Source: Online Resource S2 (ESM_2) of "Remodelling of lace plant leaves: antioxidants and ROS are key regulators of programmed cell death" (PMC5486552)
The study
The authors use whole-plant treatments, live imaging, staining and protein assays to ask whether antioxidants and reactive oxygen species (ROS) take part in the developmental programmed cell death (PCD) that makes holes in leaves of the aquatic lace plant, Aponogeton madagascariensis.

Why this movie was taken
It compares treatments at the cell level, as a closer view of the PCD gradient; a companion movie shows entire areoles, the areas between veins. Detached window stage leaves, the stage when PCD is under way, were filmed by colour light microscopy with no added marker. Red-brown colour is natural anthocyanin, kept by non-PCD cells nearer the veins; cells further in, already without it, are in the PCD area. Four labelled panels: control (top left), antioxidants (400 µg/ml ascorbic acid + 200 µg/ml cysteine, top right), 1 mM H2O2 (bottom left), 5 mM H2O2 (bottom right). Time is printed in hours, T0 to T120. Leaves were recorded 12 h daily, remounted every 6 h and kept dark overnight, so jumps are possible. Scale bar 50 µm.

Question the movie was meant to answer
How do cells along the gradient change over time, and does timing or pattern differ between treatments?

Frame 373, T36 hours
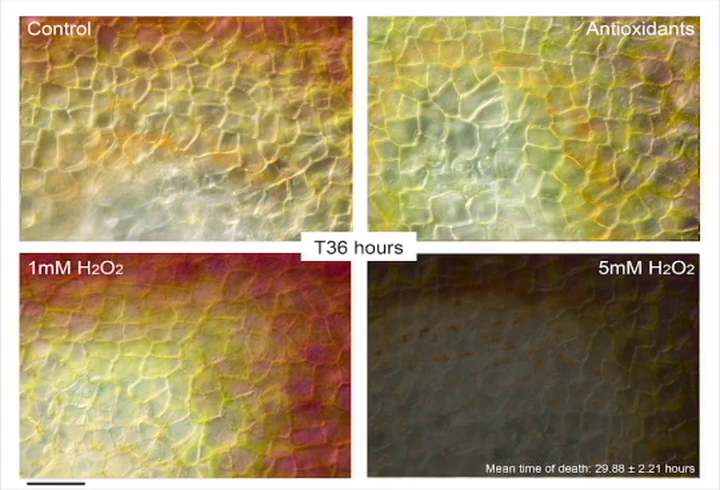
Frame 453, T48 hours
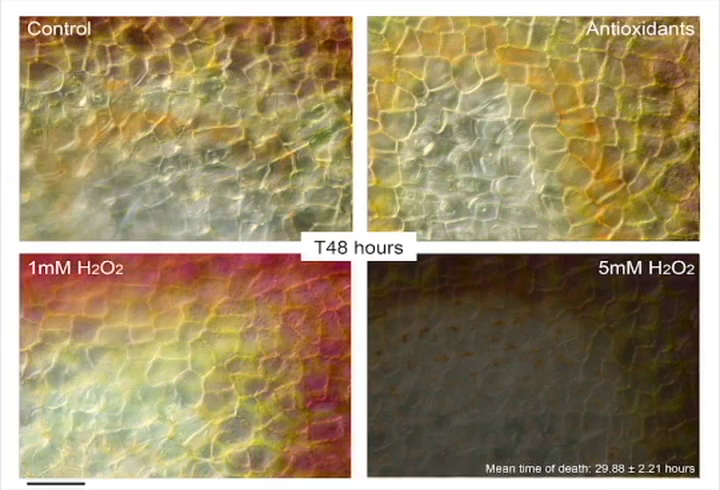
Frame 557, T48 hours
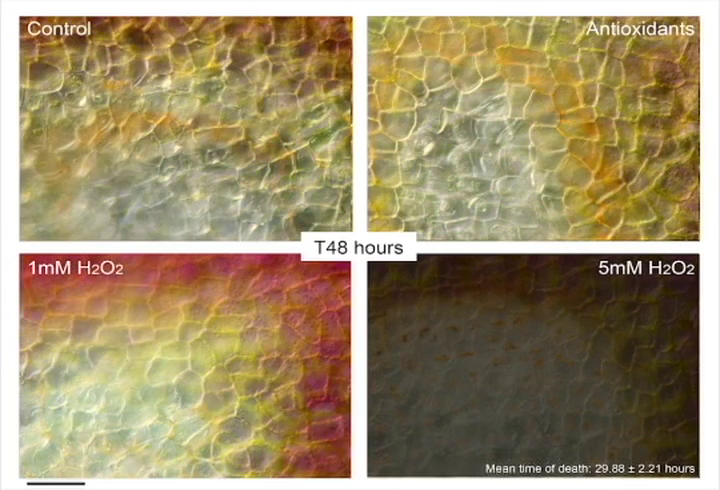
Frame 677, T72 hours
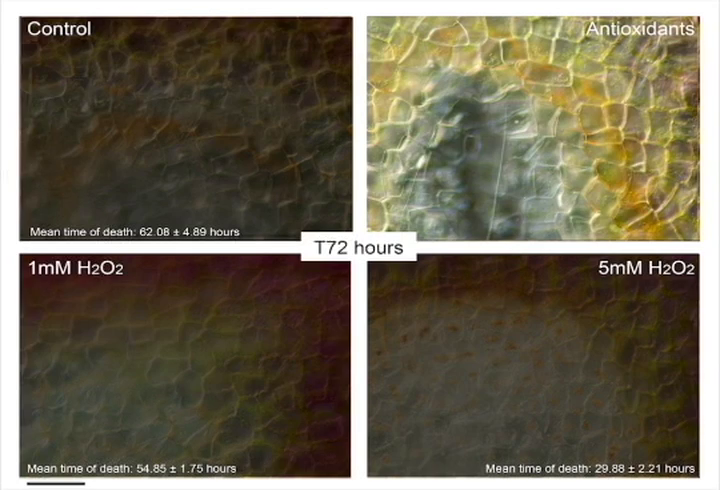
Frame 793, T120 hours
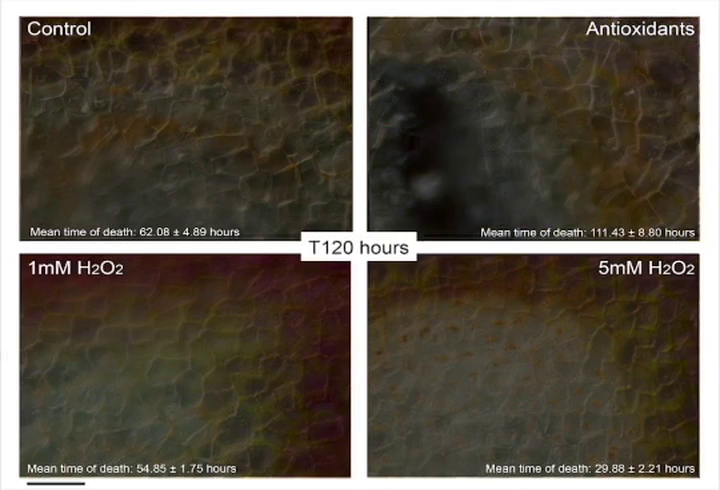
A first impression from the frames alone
Orange-tinted cells form a lasting border around the antioxidant-treated death zone and stay firm. Seen: the orange tint is absent at T24, appears by T36 exactly where clearing stops, is strongest at T48, and is still present at T96 in cells with firm walls beside collapsed ones. The companion view (earlier notes) shows a full ring of largely the same cells. Known: the background describes anthocyanin and chlorophyll steps only and does not predict an orange state. Inference: these may be a distinct arrested or stress-responding border state, with carotenoids unmasked by chlorophyll loss, oxidised phenolics, or altered anthocyanin, perhaps marking where death halts. The tint could also be a passive residue.

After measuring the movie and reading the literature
Orange ring around dying leaf patch: already reported
In the one antioxidant-treated lace plant leaf shown, a ring of orange cells forms around the patch of dying cells and lasts for days; the authors already describe it as a protective phenolic ring that stained as if it contained suberin, the waxy polymer of cork.

As a lace plant leaf opens its holes, cells in the middle of each areole lose their red pigment, then their green, and die outward. The first reader noticed that in the antioxidant-treated leaf a border of orange cells frames the death zone and persists.

What the movie cannot test comes first: it carries no spectra, suberin stain, viability dye or attached leaf, so the pigment's identity and any role in stopping death are untested here.

The border itself is real in the one leaf shown. The movie is a slide show of held stills, giving five usable time points. Orange is absent at T24 by eye, present at T36 and strongest at T48. In the companion view, which seems to be the same leaf and so no replicate, an orange peak redder than tissue on both sides is found in 27 of 27 sectors at T36, T48 and T72 and 26 of 27 at T96. A colour cast cannot make that.

The description needs correcting. At T36 one to three green cells lie between the clear patch and the orange file, so orange does not appear exactly where clearing stops. Clearing then seems to approach the ring, but a fixed threshold exaggerates it: 35 to 14 px, against 21 to 14 px with a relative one. At the lower pole the ring crosses formerly green tissue, which argues against leftover anthocyanin; unmasked carotenoid is weakened but not excluded.

Other leaves speak against a special death-stopping state. The control has a broken orange arc, and by T48 cells outside it look crumpled. A 5 mM peroxide leaf in Fig. 4d has an orange-brown band at the clear edge, at the time the text says its outer cells had died.

The source paper already reports the finding. It describes a strong phenolic ring at 36-48 h, more pronounced than in the control, says Fluorol Yellow staining suggests suberin (data not shown), and proposes a protective barrier like the rim of mature perforations. Fig. 4b shows it at T48 and T133. A later transcriptome study finds suberin genes most expressed at this leaf stage. The reader's 'stress-responding border, phenolic' is close to the authors' view; 'arrested' and 'marks where death halts' are unsupported.

What is left as new is small: in one detached leaf, orange leads clearing by one to three cells at T36. A viability and Fluorol Yellow time course on tracked cells, in several leaves including attached ones, would test whether that matters.

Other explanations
1. Carotenoid unmasked by chlorophyll loss, about 8%. For: orange-yellow colour in cells losing green. Against: inner cells go clear without an orange phase at the sampled 12-24 h steps (a brief phase could be missed), and some orange cells keep green at T72. Not excluded.
2. Residual or altered anthocyanin, about 5%. For: on the sides the ring lies near the anthocyanin boundary. Against: at the bottom pole it crosses tissue that was green at T24, with green cells left outside.
3. Passive browning of phenolics in or leaking from dying cells rather than an organised barrier, about 5% as the whole account but a likely contributor. For: orange-brown band in the 5 mM leaf at T48. Against: colour in the antioxidant leaf appears outside the clear patch in cells with intact outlines and some green.
4. White balance, focus or editing, about 2%. Methods allow even colour edits. Against: redder than both sides in 27 of 27 sectors at T36-T72; seen at two magnifications and in Fig. 4.
Separately, handling or detached-leaf stress may be the trigger; this is compatible with the best explanation and the partial control arc, and is untested without attached leaves.

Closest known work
Nearest, opened: PMC5486552 (the source): same ring, same timing, same barrier reading. Left as new: only the 1-3 cell lead of orange over clearing at T36, in one leaf.
PMC8361799 (opened, keyword passages): suberin-biosynthesis genes highest in window stage leaves, read as support for deposition at that stage; no orange ring imaging in the passages read.
PMC3466136 (opened, keyword passages): order of cell dismantling in lace plant PCD; the terms suberin, phenolic, orange and carotenoid brought up no relevant passage.
Gunawardena et al. 2007 (not opened; known as cited in the source): suberin at mature perforation borders.
PMC9516177 (not opened, abstract only): BOS1 controls wound-induced cell death spread in Arabidopsis; the source makes a related bos1 comparison.

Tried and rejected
A fixed hue and chroma mask for orange failed: 1.6% of the panel at T48, and it also caught brown anthocyanin tissue; replaced by local a* peaks. Phase-correlation registration gave poor errors (0.81-0.95) because of remounting and tearing; cells were matched by eye. The ellipse-scaled profile was unstable at T36; replaced by sectors. Strong closure of the gap between clearing and ring was dropped as a firm claim after the relative threshold gave only 21 to 14 px. Fixed control patches inside and outside the arc were discarded because the tissue shifted between T36 and T48.

